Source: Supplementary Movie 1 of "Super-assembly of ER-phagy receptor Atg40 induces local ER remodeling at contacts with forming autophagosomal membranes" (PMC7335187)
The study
The authors ask how Atg40, a receptor in the endoplasmic reticulum (ER) membrane of budding yeast, works with Atg8, a protein on forming autophagosomal membranes, when parts of the ER are degraded by autophagy. They use yeast cells, crystal structures and purified proteins.

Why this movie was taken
It is a test-tube experiment with no cells. Two recombinant proteins, 10 µM each, were mixed in a glass-bottom dish: mCherry-Atg8 carrying a coiled coil that makes it a tetramer, and SNAP-GST-40C, the C-terminal Atg8-binding region of Atg40 (residues 194–256) made dimeric by GST. The round bodies are condensates of these proteins. Confocal microscope, 60x objective. Left: red, presumably mCherry-Atg8. Right: the same field in grey, apparently transmitted light. SNAP-GST-40C has no separate channel here. The printed clock runs from 0 s to 13 min 18 s over 400 frames, about 2 s apart. Scale bar 5 µm.

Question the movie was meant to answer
How do the condensates behave over time, in shape, size, position and relation to their neighbours?

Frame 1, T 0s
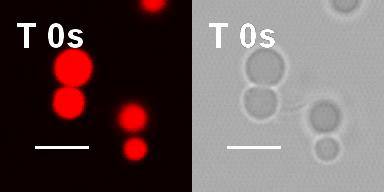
Tetrameric mCherry-Atg8 and dimeric SNAP-GST-40C have already separated from the solution into dense, protein-rich condensates. Each Atg8 can bind the Atg40 C-terminal region, so a four-armed partner and a two-armed one can link into an extended network. In the cell, Atg40 sits in the ER membrane and Atg8 on the forming autophagosomal membrane. The engineered oligomers probably mimic the crowding of both at that contact, stripped of membranes, to ask whether multivalent binding alone can assemble the proteins.

mCherry-Atg8 fills the bodies and is barely detectable between them, so it is strongly concentrated there, although the signal looks saturated and gives no partition ratio. SNAP-GST-40C is presumably inside too, but has no channel here. The condensates are nearly circular, about 2 to 3.5 µm across, as expected if surface tension shapes them. The largest touches a neighbour, yet a faint dark line still divides them and no broad neck joins them. A second pair lies close together, its upper member blurred and so probably at a different height.

Roundness alone does not prove fluidity. If bonds keep breaking and re-forming, touching condensates should merge and relax into one sphere; if the network is gel-like, they should stick without rounding up.

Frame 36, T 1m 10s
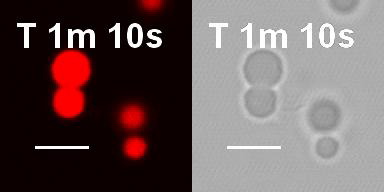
The touching condensates seem to be moving into closer contact, perhaps beginning to fuse. Over about a minute their centres draw roughly 0.2 to 0.3 µm closer, and the dark seam in the mCherry-Atg8 signal largely fades, giving way to a broader contact. The pair also drifts and pivots together, so the two are probably adhering. If Atg8–Atg40 bonds are exchanging across the contact, the two networks could be joining while surface tension pulls them together. One condensate tilting partly over the other would also shorten the projected distance, and the boundary still visible in transmitted light argues against calling this fusion yet.

Both keep their own rounded outlines, so any merging is slow for bodies this small, suggesting a viscous material. The second pair stays separate at unchanged spacing. Its upper member dims in mCherry but keeps its transmitted-light size, so a focus shift or bleaching is more likely than protein loss.

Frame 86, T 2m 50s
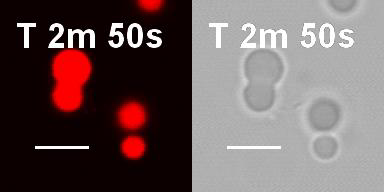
The touching condensates are now fusing. Over 100 s the pair shortens end to end from about 6.3 to 5.8 µm, and its waist widens from roughly 2.0 to 2.5 µm. In transmitted light the boundary fades to a trace across a continuous neck; a tilted overlap should leave crossing outlines, so coalescence now fits better. Atg8–Atg40 bonds are probably breaking and re-forming across the contact, letting protein flow into the neck as surface tension reduces the exposed area.

The waist is the sharpest-curved region and fills first, while both lobes stay round. Several other condensates, at about 3 µm radius, fuse in roughly 0.03 to 2 s (PMC8514506), so merging over minutes suggests a very viscous liquid with slowly exchanging crosslinks.

The mCherry seam briefly reappeared at 1 min 26 s as focus shifted, so its earlier fading was weak evidence for joining. The upper member of the second pair has brightened again, pointing to focus rather than bleaching. That pair keeps its spacing, so closeness alone has not made it fuse.

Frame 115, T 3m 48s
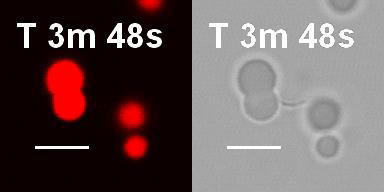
The fusing pair now behaves as one joined body, but it is rounding up only slowly. Its two lobes swing together by roughly 20° and move about 1 µm toward the lower-lobe end without separating, so the contact is mechanically firm. Swing and shift rise and fall together, as if the body hinged about a point some 4 µm to its side, toward the thread and the second pair. A free particle would turn and drift independently, so something probably holds it there.

The lobe centres draw closer, from about 2.7 to 2.4 µm, and the waist widens from roughly 2.5 to 2.8 µm. Much of that widening appears in the last 10 s, when the lower lobe also looks broader and a faint boundary shows in transmitted light. A change of focus or tilt probably exaggerates this step, so I would not read it as a burst of fusion.

Surface tension is probably still pulling the bodies together while Atg8–Atg40 crosslinks rearrange slowly. The second pair keeps its spacing and stays unmerged. The thin thread beside the fusing pair shows no clear mCherry-Atg8, so its nature is unknown, but it lies where a holding link would have to be.

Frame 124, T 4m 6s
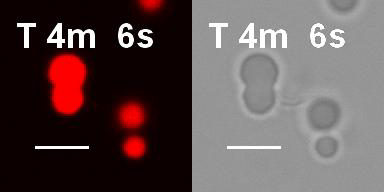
The fusing body mostly moves as a unit in these 18 s, with no measurable further rounding. It swings back away from its lower-lobe end by about 0.6 µm, with back-and-forth steps of up to half a micrometre, and its long axis turns back by roughly 10°. The second pair barely moves, so this is motion of the condensate rather than the stage. Both lobes travel together, which again shows a firm joint.

Shift and turn again go together as if the body hinged about a point roughly 4 µm to its side, among the thread. Thermal kicks probably drive the motion, while a link on that side limits it.

End-to-end length fluctuates between about 5.6 and 5.9 µm and the waist stays near 2.7 µm. The broad lower lobe and faint boundary seen at 3 min 48 s are gone, supporting the view that they came from tilt or focus; for the same reason, the continuous look of the interior is only weak evidence for complete mixing. Crosslinks probably rearrange too slowly for relaxation to show here.

The thread keeps its place but sharpens and fades as the body comes and goes, so a mechanical link between them is possible. The second pair remains unmerged.

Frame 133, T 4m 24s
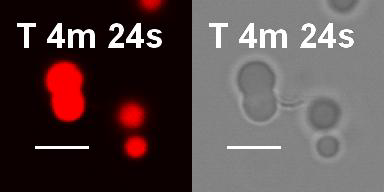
The fused body again moves as one unit, with no measurable rounding over these 18 s. It rocks back and forth by a few degrees, then shifts about 0.7 µm toward the lower lobe's end, mostly in the last 4 s, leaving its axis roughly 10° off its earlier line. The separate condensates stay almost in place, so this is not stage drift. Thermal motion can explain the steps, but not how little the body travels overall: a free particle of this size in dilute solution should wander several micrometres in a minute or two, whereas this one has kept within about 1.5 µm for more than four minutes. Its shift and turn remain coupled, as if it hinged on the thread side, so it is probably held there.

The lobe centres remain about 2.4 µm apart, end-to-end length about 5.7 µm and the waist near 2.8 µm. The joint therefore carries motion without bending or slipping visibly, while any crosslink rearrangement is too slow to show.

A faint boundary in transmitted light comes and goes with tilt or focus, and is present again now. Complete mixing of the two networks is therefore not shown, and saturated mCherry-Atg8 cannot settle it.

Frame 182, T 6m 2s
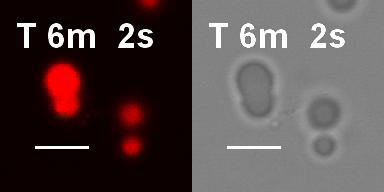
The fused body keeps rounding up slowly, with its waist filling first. By 5 min 12 s to 5 min 30 s the waist has widened from about 2.8 to 3.0 µm, while end-to-end length has slipped from about 5.7 to an average near 5.5 µm, with scatter of about 0.1 µm. That fits surface tension working against Atg8–Atg40 crosslinks that rearrange over minutes, probably drawing protein into the neck.

The later shortening below 5.4 µm is less certain. It appears only after 5 min 30 s, as mCherry-Atg8 dims in all the condensates and the thread blurs, so focus or tilt probably contributes. The lower lobe now looks thinner in mCherry but remains broad in transmitted light, which argues against protein loss. The smoother outline there suggests further relaxation, but its missing boundary is no proof of mixing.

The body swings about 10° further toward the second pair by 5 min 18 s and back again, shifting as it turns, as if still hinged on the thread side. The second pair stays unmerged and nearly the same size in transmitted light, so its dimming reflects focus or bleaching rather than dissolution.

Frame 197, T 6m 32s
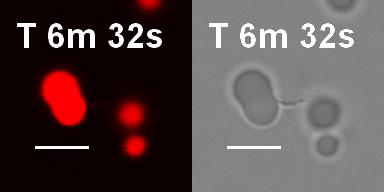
The shortening of the fused body now looks real, so slow relaxation is probably continuing. mCherry-Atg8 brightens again in the fused body and both separate condensates between 6 min 8 s and 6 min 12 s, too fast and too widespread for protein exchange, so focus caused the dimming and the lower lobe's thin look. With the outline sharp again, end-to-end length stays at about 5.3 to 5.5 µm, below the earlier 5.7, and the waist is near 3.1 µm. Some tilt could still contribute, but surface tension rounding up an Atg8–Atg40 network with slowly exchanging crosslinks fits best.

The body also pivots roughly 15° and moves most of a micrometre toward its lower-lobe end, chiefly in the last 10 s, as one unit. Its lower lobe now meets the thread, at least in projection, and the thread sharpens as the body swings down beside it. With shift and turn still coupled about a point on that side, the thread is a plausible link, although it shows no clear mCherry-Atg8.

The smaller condensate of the second pair shifts sideways about 0.3 µm without changing its spacing or merging. A two-lobed outline remains in the fused body, so relaxation is incomplete.

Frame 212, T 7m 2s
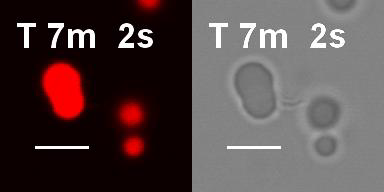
The fused Atg8–Atg40 body shows no measurable further rounding in these 30 s. Its end-to-end length stays near 5.3 to 5.4 µm, its waist is about 3.0 to 3.1 µm, and a shallow notch still marks the two lobes. The shorter length has now held through more rocking and drift, which supports real relaxation over a passing tilt. Surface tension is probably still acting, but the remaining curvature differences are small and crosslink rearrangement is too slow to show here.

The body jitters by up to 0.4 µm without net movement until 7 min, then shifts roughly half a micrometre away from its lower-lobe end and turns back about 6° by 7 min 2 s, as one rigid unit. The separate condensates stay almost in place, so this is not stage drift; thermal kicks on a body held at one side fit best.

The thread stays where it was and softens while a gap opens beside the lobe. It would not need to be taut to limit the body's travel, so this does not exclude it as a flexible link. The second pair remains unmerged.

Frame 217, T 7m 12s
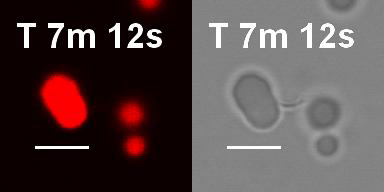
The fused Atg8–Atg40 body again mostly moves as one unit, and these 10 s give no firm sign of further rounding. It shifts about 1 µm toward its lower-lobe end, roughly half of that in the last 2 s, and pivots about 10 to 15°, with a small swing back at 7 min 10 s. The separate condensates barely move. Shift and turn again fit an arc about a point some 4 µm away on the thread side, so thermal motion of a hinged body explains this path better than free drift.

The body's smooth, capsule-like outline now should not be read as completed fusion. The notch between the lobes is shallow at 7 min 8 s, distinct at 7 min 10 s and nearly gone at 7 min 12 s, while end-to-end length stays near 5.3 to 5.4 µm. Crosslinks that took minutes to fill the neck are unlikely to reshape it back and forth in 2 s, so the body is probably rolling or tilting, or focus is shifting.

The lower lobe meets the thread again in projection, and the thread grows sharper as it does, as expected if the two are connected. The second pair remains unmerged.

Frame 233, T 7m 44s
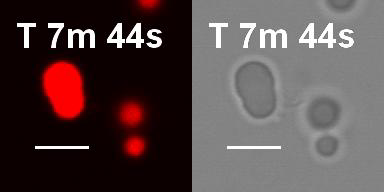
The fused Atg8–Atg40 body keeps wandering and rocking as one unit, with no measurable further rounding over these 32 s. It moves about 0.9 µm away from its lower-lobe end by 7 min 28 s, returns roughly half a micrometre by 7 min 38 s, then moves away again, while its axis swings back and forth by up to about 14°. The separate condensates barely move. The reversing path and the tight coupling of shift to turn fit thermal motion about a hinge on the thread side better than steady flow or free drift.

End-to-end length stays near 5.3 to 5.4 µm, and a notch reappears on one side between the broader upper lobe and the narrower lower one. This confirms that the smooth outline at 7 min 12 s reflected orientation or focus. Surface tension probably still acts, but crosslink exchange is too slow to show.

The thread blurs and sharpens in step with the body, clearest when the lower lobe lies beside it. The separate condensates do not change in step, so the body probably moves the thread, which supports a mechanical connection; the thread still shows no clear mCherry-Atg8. The second pair remains unmerged.

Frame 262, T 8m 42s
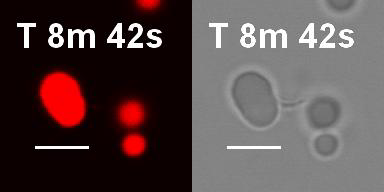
The fused Atg8–Atg40 body is relaxing very slowly. It broadens from about 3.6 to 3.8 µm over this minute while end-to-end length stays about 5.3 to 5.4 µm, so its length-to-width ratio falls from roughly 1.45 to 1.41. The notch between its lobes, still visible around 8 min 12 s, becomes shallow, though its visibility varies with tilt. Surface tension drawing protein into the waist through slow crosslink exchange would explain both changes.

The body swings out and back by 8 min 4 s and stays nearly in place until 8 min 32 s. It then shifts about 1 µm toward its lower-lobe end and turns roughly 15°, as one unit and again along an arc about the thread side.

The thread sharpens at 7 min 54 s and 8 min 42 s, both times with the lobe beside it. At the second, the separate condensates keep their brightness, which favours contact or thread movement over a focus change. The second pair brightens by 8 min 4 s, probably from focus, but remains unmerged.

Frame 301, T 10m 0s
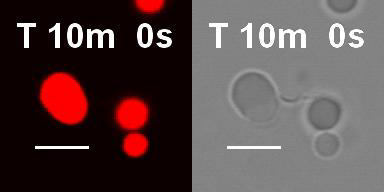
The fused Atg8–Atg40 body rounds up measurably over these 78 s, toward a stubby ovoid. It broadens from about 3.8 to nearly 4.0 µm while its length slips from about 5.3 to 5.2 µm, so the length-to-width ratio falls from about 1.4 to 1.3. Surface tension with slow crosslink exchange would do this. A notch still shows at 9 min 8 s, while both sides look smooth by 9 min 48 s to 10 min; focus shifts late in the interval and the lower lobe's edge fades in transmitted light, so tilt may help hide it.

The upper member of the second pair brightens and widens in mCherry-Atg8 while its transmitted-light size barely changes, which indicates focus rather than protein uptake. With both members sharp, a dark gap of 0.1 to 0.2 µm separates them, close to the resolution limit. Their surfaces probably do not touch in this plane, which could explain why they have not fused.

The fused body moves back and forth over about 1 µm as its axis turns further toward the second pair. The thread fades as the body moves away at 8 min 56 s, then bows as the body returns, suggesting a flexible fibre that the body pushes or pulls.

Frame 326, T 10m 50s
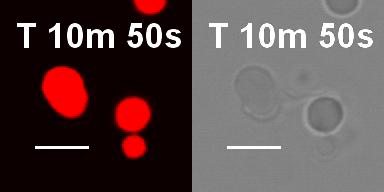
The fused Atg8–Atg40 body has not finished rounding: a shallow notch between its lobes shows on one side at 10 min 50 s, and transmitted light again gives a two-lobed outline. The smooth ovoid I described at 10 min was therefore at least partly orientation or focus. End-to-end length stays near 5.2 to 5.3 µm, so surface tension and slow crosslink exchange produce no measurable relaxation in these 50 s. The body rocks back and forth, ending roughly half a micrometre away from its lower-lobe end, still as one unit.

The second pair remains unmerged, with a clearer gap in mCherry-Atg8. Its upper member looks about 10% wider and its lower member slightly narrower, which might suggest ripening, with protein passing from small to large. However, the small one's apparent loss would supply only a fraction of the gain, so changed focus or height is likelier. The lower member nearly vanishes in transmitted light but keeps strong mCherry-Atg8, so it has not dissolved.

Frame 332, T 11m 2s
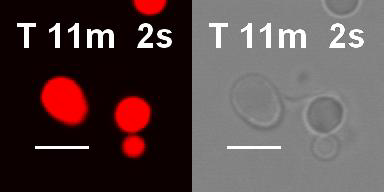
The fused Atg8–Atg40 body shows no rounding I can separate from tilt and focus in these 12 s. It now has a smooth, egg-shaped outline, broader at the upper lobe. The notch fades by about 10 min 52 s, too fast for crosslinks that took minutes to fill the neck, and end-to-end length falls only slightly, to about 5 µm. The body shifts roughly 0.8 µm toward its lower-lobe end, with a partial reversal and the largest step in the last 2 s, and pivots about 10°, still as one unit.

The small member of the second pair regains a clear ring in transmitted light while its mCherry-Atg8 dims and narrows slightly. A transparent condensate has least contrast near best focus, so its near-disappearance at 10 min 50 s was optical, and its slight narrowing is no sign of ripening. The fused body's outline changes similarly, so losing the internal boundary does not prove mixing. The second pair remains unmerged.

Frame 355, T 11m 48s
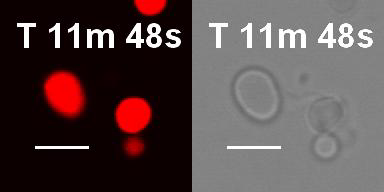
The fused Atg8–Atg40 body keeps a smooth egg-shaped outline through these 46 s, with no notch on either side as it pivots about 10° and changes focus. Because rolling or refocusing exposed a notch within seconds before, its absence strengthens the case that the waist has nearly filled by slow crosslink exchange. The body is not yet a sphere: it stays about 1.3 times longer than wide.

Its mCherry-Atg8 length falls from about 5.1 to 4.6 µm, but its width shrinks too and its transmitted-light outline changes little, so this is probably the optical section leaving its widest plane, not faster relaxation. The body shrinks and recovers around 11 min 24 s to 11 min 40 s while its neighbours do not, so it probably also bobs or tilts. It shifts about 0.7 µm away from its lower-lobe end, mostly after 11 min 32 s.

The second pair's smaller member wobbles about 0.25 µm and dims, but its sharp, unshrunken ring indicates defocus, not dissolution. The pair remains unmerged.

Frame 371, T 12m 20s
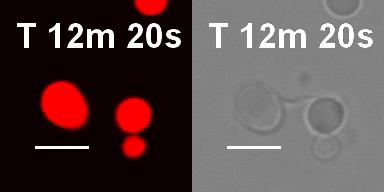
The fused Atg8–Atg40 body is still relaxing, now close to a plump ovoid. Once focus sharpens between 12 min 10 s and 12 min 14 s, the body measures about 4.8 to 4.9 µm long and 4 µm wide, with no notch. The earlier 4.6 µm was therefore partly optical, but even the recovered length is slightly below the 5 µm at 11 min 2 s. The length-to-width ratio is about 1.2, as expected if surface tension rounds the body while crosslinks exchange slowly, though tilt could still shorten it.

The body shifts about 1.1 µm toward its lower-lobe end, mostly between 12 min 4 s and 12 min 10 s, and pivots roughly 10 to 15° as one unit.

The second pair's smaller member regains strong mCherry-Atg8 at about 2 µm across, too abruptly for protein uptake, confirming that defocus rather than dissolution dimmed it. A narrow gap remains, so the pair has not fused. The thread sharpens and seems to reach both the fused body and the larger condensate. It shows no clear mCherry-Atg8, but it lies where the body's coupled shifts and turns place their hinge, so it may link the two.

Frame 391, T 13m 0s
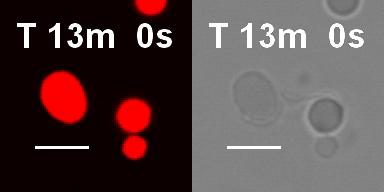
The fused Atg8–Atg40 body shows no measurable rounding over these 40 s. It stays smooth and notch-free, and now measures about 5.0 to 5.1 µm long and 4.0 µm wide, a ratio of about 1.25. Tilt therefore probably exaggerated the plumpness slightly at 12 min 20 s. Relaxation of the waist still looks real, but the gentler remaining curvature drives it weakly, and slow crosslink exchange would hide further progress. Near 12 min 34 s its mCherry-Atg8 edge softens while a bright ring appears in transmitted light, marking defocus rather than protein loss.

The body first swings toward its lower-lobe end, turning about 10°, reverses by about 1 µm by 12 min 34 s, then jitters until a last step and pivot of roughly 10° by 13 min. Its neighbours barely move. The thread bows sharply when the body is farthest down and loosens as it leaves, in step with the swing, which fits a flexible link holding a thermally jostled body.

The second pair's smaller member loses its ring but keeps strong mCherry-Atg8, so focus changed. A narrow gap persists, and the pair remains unmerged.

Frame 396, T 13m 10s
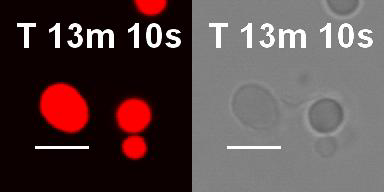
The fused Atg8–Atg40 body shows no measurable relaxation over these 10 s. It remains a smooth ovoid about 5 µm long and only about 1.25 times longer than wide. The weak remaining curvature and slow crosslink exchange probably hide any progress on this timescale.

The body travels about 1 µm toward its lower-lobe end and pivots roughly 10 to 15°, still along an arc about the thread side. It moves in the first 4 s, nearly pauses, then takes its largest step in the last 2 s. In transmitted light its rim switches between dark, bright-ringed and faint within seconds, while the second pair changes little. The body is therefore probably bobbing or tilting through the focal plane, as thermal motion of a loosely held body would allow, which also explains a slight, passing shrinkage of its mCherry-Atg8 outline at 13 min 4 s.

The thread bows between the fused body and the larger condensate without clear mCherry-Atg8. The second pair keeps its narrow gap and stays unmerged.

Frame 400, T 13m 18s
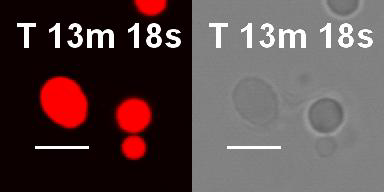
The fused Atg8–Atg40 body ends the movie as a smooth, notch-free ovoid, still short of a sphere and with no measurable rounding in these 8 s. It barely moves until 13 min 14 s, then shifts about 0.5 µm away from its lower-lobe end and pivots by about 10° as one unit. Its neighbours stay in place. The thread fades as the body leaves, in keeping with a flexible link between them.

Over the whole movie, two touching condensates became one body: length fell from about 6.5 to 5 µm, width grew from about 3.6 to 4 µm, the waist filled, and the length-to-width ratio dropped from roughly 1.8 to 1.25. Surface tension working against slowly exchanging crosslinks explains this best, making the material a viscous liquid that relaxes over ten minutes or so. With one fusion event, later stiffening into a gel cannot be excluded, and saturated mCherry-Atg8 cannot show internal mixing. The second pair, still separated by a gap close to the resolution limit, gave no clear test of fusion.

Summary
Tetrameric mCherry-Atg8 and dimeric Atg40 C-terminal region (SNAP-GST-40C) probably crosslink through many weak Atg8–Atg40 bonds. Even without membranes, they form dense condensates concentrated in Atg8. At 0 s, two touching condensates are still divided by a seam. They draw closer by 1 min 10 s and share a continuous neck by 2 min 50 s. From about 3 min 48 s they rock and drift as one body while the waist fills. At 7 min 44 s a notch still marks the two lobes. It comes and goes with tilt and focus until about 11 min, then stays away. By 13 min 18 s the body is a smooth ovoid: its length has fallen from about 6.5 to 5 µm, its width has grown from about 3.6 to 4 µm, and its length-to-width ratio has dropped gradually from about 1.8 to 1.25. Surface tension, opposed by slow bond exchange, explains this best. The second pair stays round and separate, and its brightness changes are probably focus effects.

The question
Partly. Touching condensates coalesce and slowly relax toward a sphere, as a viscous liquid would. The frames at 0 s, 2 min 50 s, 4 min 24 s, 7 min 44 s and 11 min 2 s show two circles become a necked pair, then a notched capsule, then an ovoid. The excess of the length-to-width ratio over 1 decays with a time constant of roughly 11 min, more slowly after 10 min. Meanwhile the fused body swings back and forth by up to about a micrometre, and its axis gradually turns by about 45°, its lower end toward the second pair, whereas its neighbours barely move. The second pair, still separated by a narrow gap at 13 min 18 s, does not fuse.

Only one fusion occurs and it never reaches a sphere, so later gelation remains possible. Saturated mCherry-Atg8 cannot show mixing, and tilt and focus limit the measurements.

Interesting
First, fusion is slow but seems to conserve volume. Several other condensates of about 3 µm radius fuse in roughly 0.03 to 2 s (PMC8514506). The two starting spheres and the final ovoid, if symmetric about its long axis, give roughly 36 to 41 µm³ at one intensity cutoff, equal within error. This suggests rearrangement without much net protein uptake or loss. I am fairly sure of the slowness, less of the volume. Z-stacks, photobleaching recovery and weaker-binding Atg40 mutants would test whether bond lifetime sets the rate.

Second, the fused body does not wander freely. Its spread stops growing quickly after about 10 s, at around half a micrometre, and its shifts and turns are tightly coupled (correlation about 0.9), as if it hinged about a point some 3.7 µm from its centre. That point lies close to the thin thread running toward the larger condensate of the second pair, and the thread sharpens and fades as the body swings. The hinged motion is well supported; that the thread is the link is a guess, and averaged frames show at most a trace of mCherry-Atg8 along it. Cutting the thread with a laser, or labelling SNAP-GST-40C, would test it.

Third, the second pair holds a gap of 0.1 to 0.2 µm, near the resolution limit, for 13 min. Its smaller member swings sideways more than it moves toward or away from the larger one, so the two may be loosely linked at a fixed distance rather than each stuck firmly to the glass. A surface barrier could also delay fusion; I cannot choose between these. Optical tweezers could push them together: prompt neck formation would show that only distance prevented fusion, while lasting contact without a neck would indicate a barrier.

